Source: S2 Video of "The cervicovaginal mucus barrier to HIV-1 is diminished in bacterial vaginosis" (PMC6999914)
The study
The authors collect fresh, undiluted human cervicovaginal mucus (CVM) from women with different vaginal microbiota, add fluorescent HIV-1 virions or nanoparticles, and track single particles to test the mucus as a barrier.

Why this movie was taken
It is the representative example for a CVM sample with polymicrobial microbiota (mixed anaerobes rather than one dominant Lactobacillus); a companion movie shows an L. crispatus-dominant sample. Replication-defective HIV-1 is labelled internally with mCherry-Gag, leaving the viral surface unaltered; virions are about 120 nm across. About 0.3 µl of virions was mixed into 30 µl of mucus in a sealed glass chamber at room temperature. Single greyscale panel, widefield epifluorescence, 100x oil objective, EM-CCD camera. The paper notes that mucus autofluorescence and contrast vary in such videos. 100 frames at 15 Hz (about 6-7 s), shown in real time. No scale bar or clock; the methods give an image resolution of 25 nm/pixel, but whether this applies to the file's pixels is unsure.

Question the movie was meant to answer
How do individual HIV-1 virions behave in this mucus over a few seconds, and how much, if at all, do they change position?

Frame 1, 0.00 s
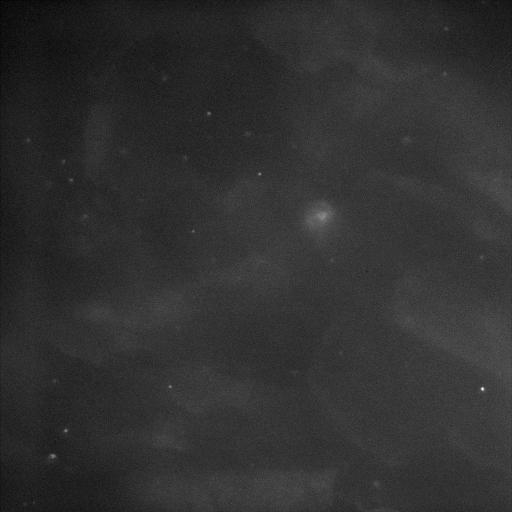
The system is a human mucus barrier challenged with HIV-1. Cervicovaginal mucus is a hydrated mesh of secreted mucins containing antibodies, shed epithelial cells and bacteria. Virions cannot propel themselves, so to reach the epithelium they must diffuse through fluid-filled pores. In other work these pores are often wider than a 120 nm virion, so trapping usually requires adhesion to the mesh, directly or through antibody, rather than sieving alone. Mixed anaerobes tend to produce less lactic acid than L. crispatus, and some make mucin-degrading enzymes, which may weaken that adhesion. With mCherry-Gag inside, the envelope meets the mucus unaltered, and the virion's motion reports whether it is bound or free. In water, one this size would wander roughly 1 µm between frames.

At this moment virions are sparse and dispersed, seen as about two dozen small puncta. The sharp ones lie near the focal plane, and the fainter, blurred ones are probably above or below it. Broad autofluorescent sheets and bands suggest an uneven gel, perhaps with shed squamous cells. The large hazy body near the centre is far too big for a single virion; it could be cell debris, a bacterial clump or aggregated virus. A single frame cannot show whether any virion is trapped.

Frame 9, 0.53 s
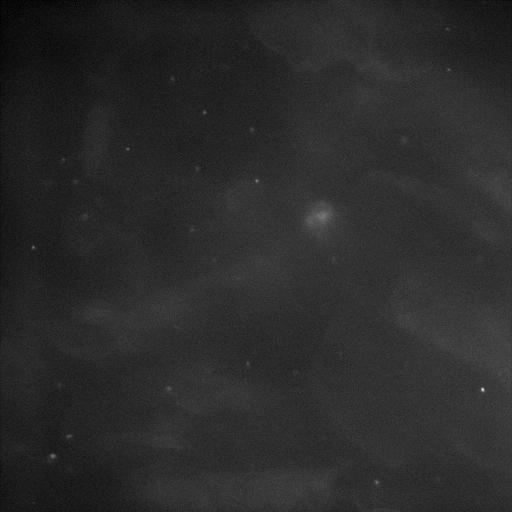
The mucus is letting many virions move while holding others nearly still. Over half a second, several sharp virions in the upper half shift by one and a half to three times their own spot width, and one by about six, in different directions: one moves down, its neighbour drifts upward, and others go sideways. The autofluorescent sheets and the large hazy body stay put, so this is not bulk flow or stage drift but probably independent thermal diffusion through fluid-filled pores. Virions also move in depth: some sharpen, others blur, one near the left edge is lost from view and another appears farther down that side.

By contrast, the brightest virion at lower right and the spot near the lower-left corner barely move, as expected if they are adhered to mucin or a cell, though either may be a larger aggregate. A fainter one at left, below the elongated autofluorescent body, is also fixed. A sharp virion just above the lower-left spot shifts by more than two spot widths, so the mesh there stays open to some particles. The movers take small steps rather than sweeping across the field, consistent with slowing by the mesh. Half a second cannot separate caged wandering from free passage.

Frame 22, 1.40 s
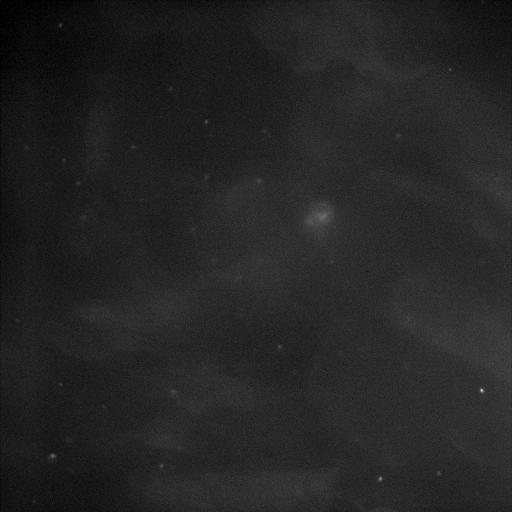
The mucus shows a graded hold on HIV-1. In the upper field, five virions have net shifts of roughly two and a half to five spot widths in differing directions, while the hazy body and autofluorescent sheets remain fixed, so thermal diffusion still fits better than flow. Several others, including a pair at left and one left of the hazy body, end near their starting places, probably slowed or tethered by the mesh, although a free walk can also return by chance.

The virion to the upper right of the hazy body repeatedly sharpens and blurs while also moving up and then left by nearly three spot widths, so it wanders in all three dimensions. Depth motion probably also explains the far-left virion that fades near its last position and new ones appearing at upper left and along the bottom. A spot at lower centre seems to jump some fifteen spot widths between consecutive frames, far more than any tracked virion moves in one step, so one virion has replaced another in focus.

The bright lower-right and lower-left spots remain good candidates for stable adhesion. So was the faint virion at left, below the elongated body: it keeps within about a tenth of a spot width until 1.33 s, then takes a first step away at 1.40 s.

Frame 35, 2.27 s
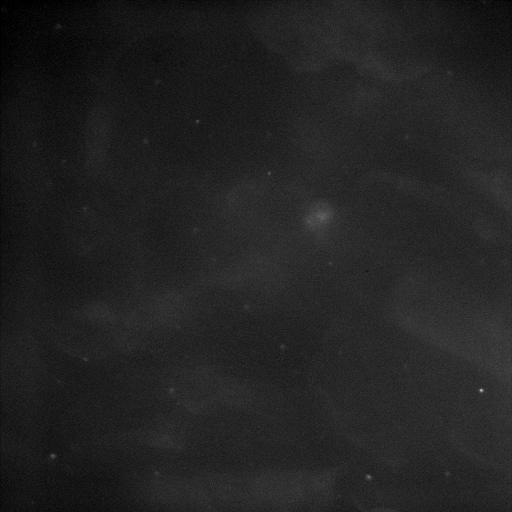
A virion that the mucus had held is now free, so this hold is reversible. The faint one at left, fixed until 1.33 s, wanders upward by nearly three spot widths, and its frame-to-frame motion rises to that of the other movers. This probably reports the loss of the last bonds to mucin or antibody, or escape from a tight pocket; its unchanged surroundings argue against local gel movement.

Other virions seem to hover and then move on, but less decisively. The sharp one above and left of the hazy body stays within about a spot width until roughly 1.9 s, then drifts up and toward that body. A bright one near the bottom hovers until about 1.7 s, then moves left by about four spot widths. A free random walk also produces such apparent pauses.

Three upper-left virions shift three to six spot widths in different directions against stationary autofluorescence, again disfavouring flow. The upper-right virion sharpens near 1.7 s and fades again, while others come into focus below the centre and at lower left, so exchange in depth continues. The bright lower-right and lower-left spots still hold, consistent with adhesion, and the lower-centre spot shifts by only about one spot width.

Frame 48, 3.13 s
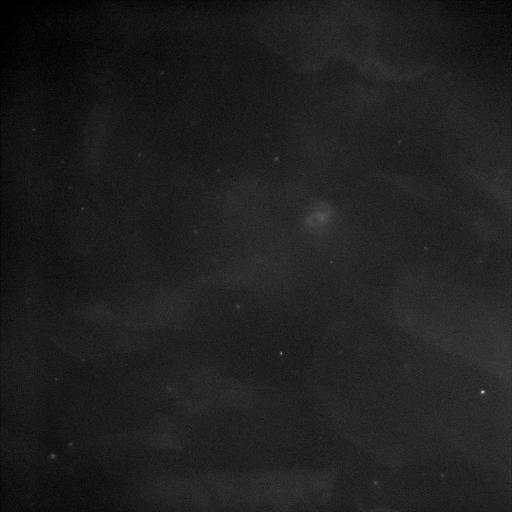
The mesh recaptures a virion while its neighbours keep wandering. The faint one at left, freed during the previous second, settles at about 2.7 s a few spot widths from its first site and then stays within about a tenth of a spot width. Hold, release and renewed hold of one particle fit reversible binding to mucin, perhaps through antibody, though a tight pocket that opens and closes would look the same.

The virion above and left of the hazy body drifts about six spot widths upward, more than half of it in the last 0.3 s. An upper-left virion moves downward about five, then nearly stops. The bright one near the bottom, which had gone left, turns back down and to the right. This reversal fits a random walk and weakens any idea of directed release from a pore.

The spot just below the hazy body barely moves, and the bright lower-right and lower-left spots still hold, probably adhered to mucin or debris. A sharp upper-left virion fades after about 2.7 s, and one right of the hazy body comes into focus. The mobile virion beside the lower-left spot, blurred for a while, sharpens again, so mobile and fixed particles sit close together there.

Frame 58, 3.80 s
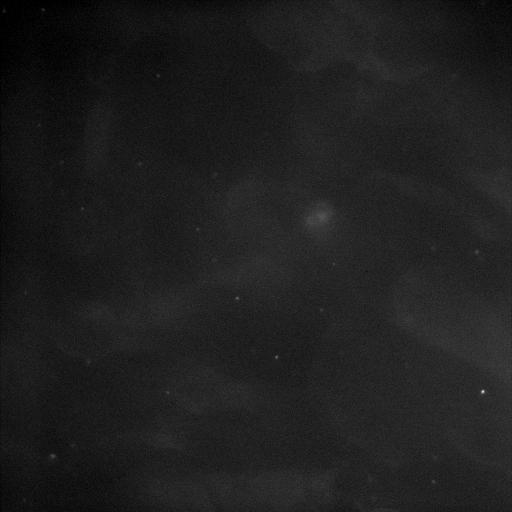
A new particle comes into focus just below the hazy body and stays where it appears. It is a broad blur at about 3.5 s, sharp by 3.6 s, and then moves by only a small part of its own width. This looks like a virion arriving from another depth and being caught by the mesh or the debris there, although the contact itself cannot be seen.

Elsewhere virions keep trading places with the focal plane. The one below and left of the hazy body dims near 3.5 s, then sharpens again while moving up about three spot widths. A fainter one farther up and left vanishes and reappears almost in place, suggesting a brief depth excursion, although replacement remains possible. The virion above and left of the hazy body is lost from view and the bright one near the bottom fades almost completely; neither need have bound or broken down. Sideways motion is still uncoordinated: one upper-left virion moves down, the far-left one up and right, and one at lower right leftward, against unmoving autofluorescence.

The bright lower-right and lower-left spots hold position, as does the recaptured faint virion at left. The virion beside the lower-left spot fades, probably by leaving focus.

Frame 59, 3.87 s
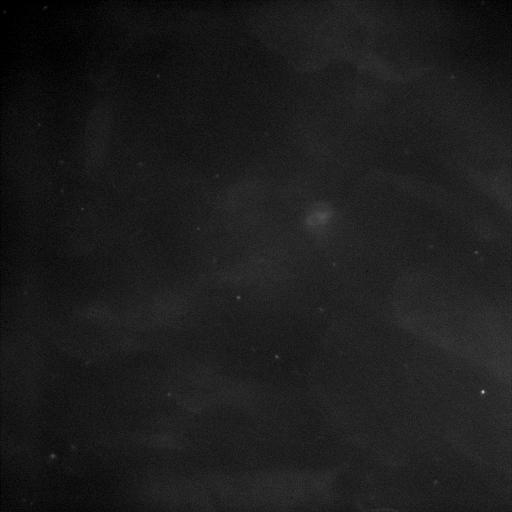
Over this single 67 ms frame step, the mucus allows HIV-1 virions only small displacements. The clearest movers, a top-left virion going up and right and a lower-left one going down and right, shift by about one spot width or less, and most others shift less or not detectably. The larger excursions seen earlier were therefore probably built from many short steps.

The spots also offer a rough ruler. A sharp virion image is set by diffraction at about 0.25 to 0.3 µm, or somewhat more with slight defocus, so a water-like step of about 1 µm would usually span several spot widths. The visible virions are thus clearly slowed, probably by mucin drag, obstruction or brief binding, although very fast virions would smear and could be missed.

The lower-right and lower-left spots still hold, as do the recaptured virion at left and the newly arrived one below the hazy body. A few faint spots change in sharpness, but one frame cannot separate depth motion from noise.

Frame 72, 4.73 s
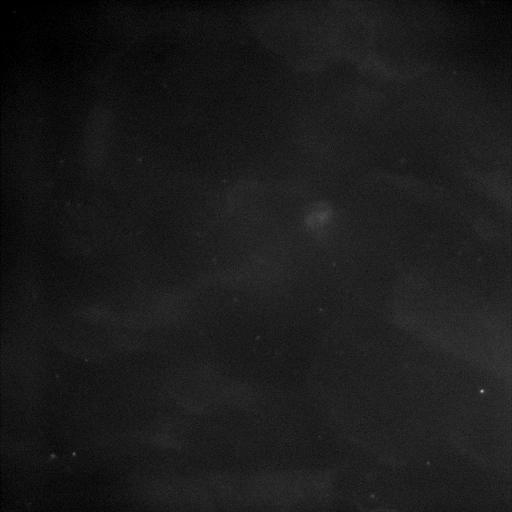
The recaptured virion at left comes free again. After staying within about a tenth of a spot width for some 1.7 s, it starts moving at about 4.4 s and drifts up and left by nearly two spot widths by 4.7 s. A second release of the same particle makes repeated binding and unbinding more likely than a permanent bond.

Focus exchange continues. Near the bottom centre, one virion fades in place while another sharpens up and to its left; around 4.5 s both are visible, so the apparent jump is a replacement. A similar swap explains the apparent shift at lower right, where both particles are visible for about half a second.

The virion below and left of the hazy body drifts down about three spot widths by 4.3 s, then returns most of the way while dimming. The one above and left of that body hovers, then moves right and down by about three after 4.5 s. Such wandering fits hindered diffusion.

The spot that arrived below the hazy body stays fixed, and a second one there scarcely moves. The bright lower-right and lower-left spots still hold. The virion beside the lower-left spot sharpens and wanders two to three spot widths, so it is diffusing next to a fixed particle.

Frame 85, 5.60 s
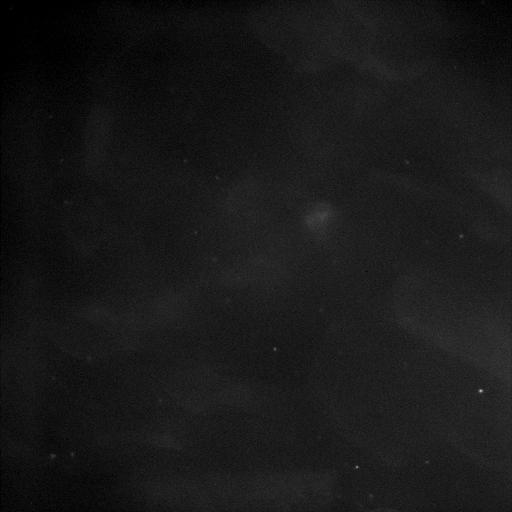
HIV-1 virions keep passing into and out of focus while the freed one continues to explore. The virion released at left moves on by several spot widths and by about 5.2 s lies so close to another that their images overlap, so which is which afterward is uncertain. Overlap in a thick sample does not show that they touched.

Below and left of the hazy body, one virion fades near its place while the earlier one, down and to its right, regains focus; both are visible around 5.0 s, so this is again two particles. An upper-left virion drifts left by about five spot widths and fades as a separate one appears to its right. Treating either pair as one track would confuse exchange with travel.

Right of the hazy body, one faint virion rises by four to five spot widths by 5.0 s, fades, and what is probably the same one returns bright and slightly higher. Its neighbour dims almost without moving sideways and may be caged laterally or on a loose tether. The sharp virion near the bottom appears only in the last 0.2 s, too late to assign a path. The virion above and left of the hazy body moves left by about three spot widths.

The bright lower-right and lower-left spots and the newer one below the hazy body still hold, strengthening the case for adhesion or tight confinement, though any may be an aggregate.

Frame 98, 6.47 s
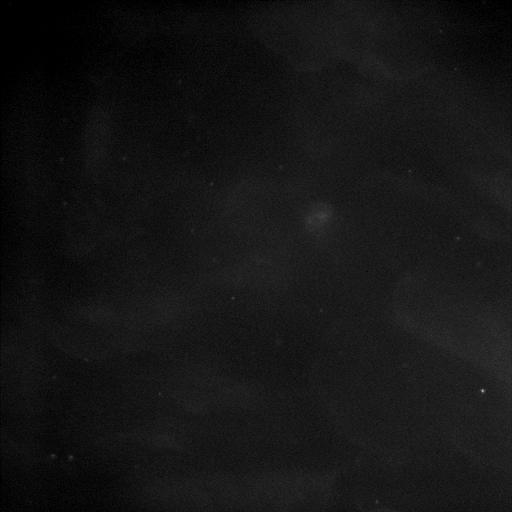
The mucus still permits short-stepped, uncoordinated wandering of HIV-1, with continuing exchange in depth. The virion above and left of the hazy body drifts left and down by about three spot widths, mostly before 6.2 s. The upper-right one moves down a similar distance. The virion right of the hazy body strays about three spot widths, dims, and returns to within one or two of its start, while its lower-right neighbour is a separate particle, since both are visible at several moments.

The sharp virion near the bottom moves up nearly three spot widths and fades by about 6.2 s, while a new one comes into focus at upper left and stays nearly in place. Loss from view is therefore still more likely defocus than binding.

The lower-left spot and the one below the hazy body stay fixed, but the bright lower-right one shifts rightward by about two-thirds of its width. It may be tethered to a flexible mesh strand or tightly caged rather than rigidly adhered. Beside the fixed lower-left spot, the neighbouring virion goes up and then down by up to about three spot widths, so one particle is held where another still diffuses.

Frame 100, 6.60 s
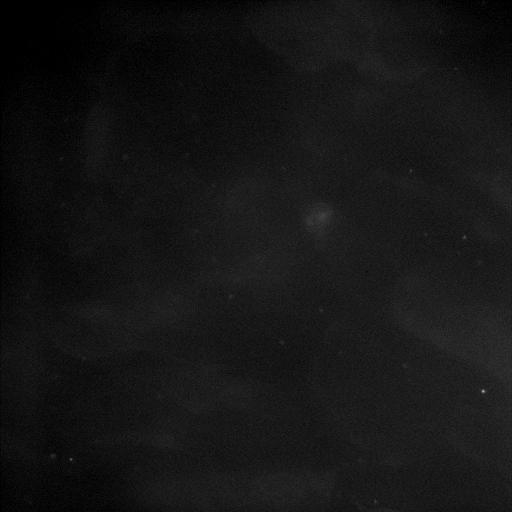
The mucus still leaves some HIV-1 virions mobile on a sub-second scale. The virion to the right of the hazy body moves rightward by just over two spot widths in two frame steps, and its image is stretched sideways midway, probably because it moved during the exposure. By the diffraction ruler this is at least roughly 0.6 µm, against about 1.4 µm typical in water over the same time. It is among the faster movers, and one short track cannot give a diffusion coefficient, but it shows diffusion rather than tight adhesion.

Most others shift by less than about one spot width. Several fade nearly in place, while the mobile virion beside the lower-left spot stays sharp. The bright lower-right and lower-left spots and the one below the hazy body hold, with no further clear shift at lower right.

Over the whole movie, this mucus slows most virions without stopping them and holds only a few spots firmly, at least one of them reversibly. Because mobile virions leave focus soonest, long visible tracks over-represent the held ones.

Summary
Cervicovaginal mucus can stop HIV-1 when virions bind its mesh, directly or through antibody; its pores average about 300 nm, wider than a virion (PMC10103693). Virions cannot propel themselves, so thermal motion must carry them toward the epithelium. From 0.00 to 6.60 s the gel stayed in place, as its autofluorescent bands and hazy body show, while most clear virions wandered independently, in steps of about 0.7 spot width per frame. Their mean squared displacement grows nearly in proportion to time, with no common direction and no trend across the movie, so most are diffusing rather than caged.

A minority were held. One faint virion at left was fixed until 1.33 s, wandered, was held again from 2.7 to 4.3 s, then left. Another particle came into focus below the hazy body at 3.6 s and stayed fixed to the end. Virions also moved in depth, so several apparent jumps were replacements (1.40, 4.73 and 5.60 s). Autofluorescence fell by more than half, probably by bleaching, so some late losses of faint spots may not be defocus.

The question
Individual virions behave differently. Most change position by two to six spot widths within a second or so, and the upper-right one ends about twelve from its start after 6.6 s. In any one-second window about three or four of some 20 clear spots stay fixed. In the companion L. crispatus-dominant movie, tracked the same way, no spot wanders and each typically jitters by less than a fifth of its width. Other work found the same direction across many samples: about 34% of HIV mobile in polymicrobial mucus against 1% with L. crispatus (PMC10103693). One movie of each kind cannot prove that bacteria cause the difference.

A sharp spot cannot be narrower than diffraction allows, so 25 nm per pixel cannot describe this file. Taking the spots as 0.25 to 0.3 µm wide, the movers diffuse at very roughly 0.2 to 0.5 µm²/s, about 8 to 20 times slower than in water. An exact value needs the true pixel size, and a bound fraction needs many fields.

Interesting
1. One virion is held, freed, held again and freed. Its step size changes more than fourfold at each switch, so I am confident of the motion. Reversible binding is the simplest cause, but an opening pocket is possible. In antibody-trapped herpes virus, such switches were very rare within 20 s (PMC6764938). Longer tracks, with and without antibody depletion, would test whether this mucus binds weakly.

2. The particle that appears below the hazy body at 3.6 s goes from a broad blur to a sharp, fixed spot. It may be a capture event from another depth; confidence is moderate, because its earlier path is unseen. Three-dimensional tracking would show it.

3. Free and fixed particles sit side by side. A virion beside the fixed lower-left spot diffuses throughout. That fixed spot is broader than single virions and dims about as much as the autofluorescence, so it may be debris or an aggregate rather than a trapped virion. Inert PEG-coated beads tracked with virions would separate pore structure from adhesion.

4. The bright lower-right spot jitters within about one spot width without escaping, more than the lower-left spot does and with little gel movement. A flexible tether or small cage fits, with moderate confidence. The virion left of the hazy body roams about three spot widths and may be in a larger cage, but one track cannot exclude chance. Comparing both with beads fixed to the gel would help.

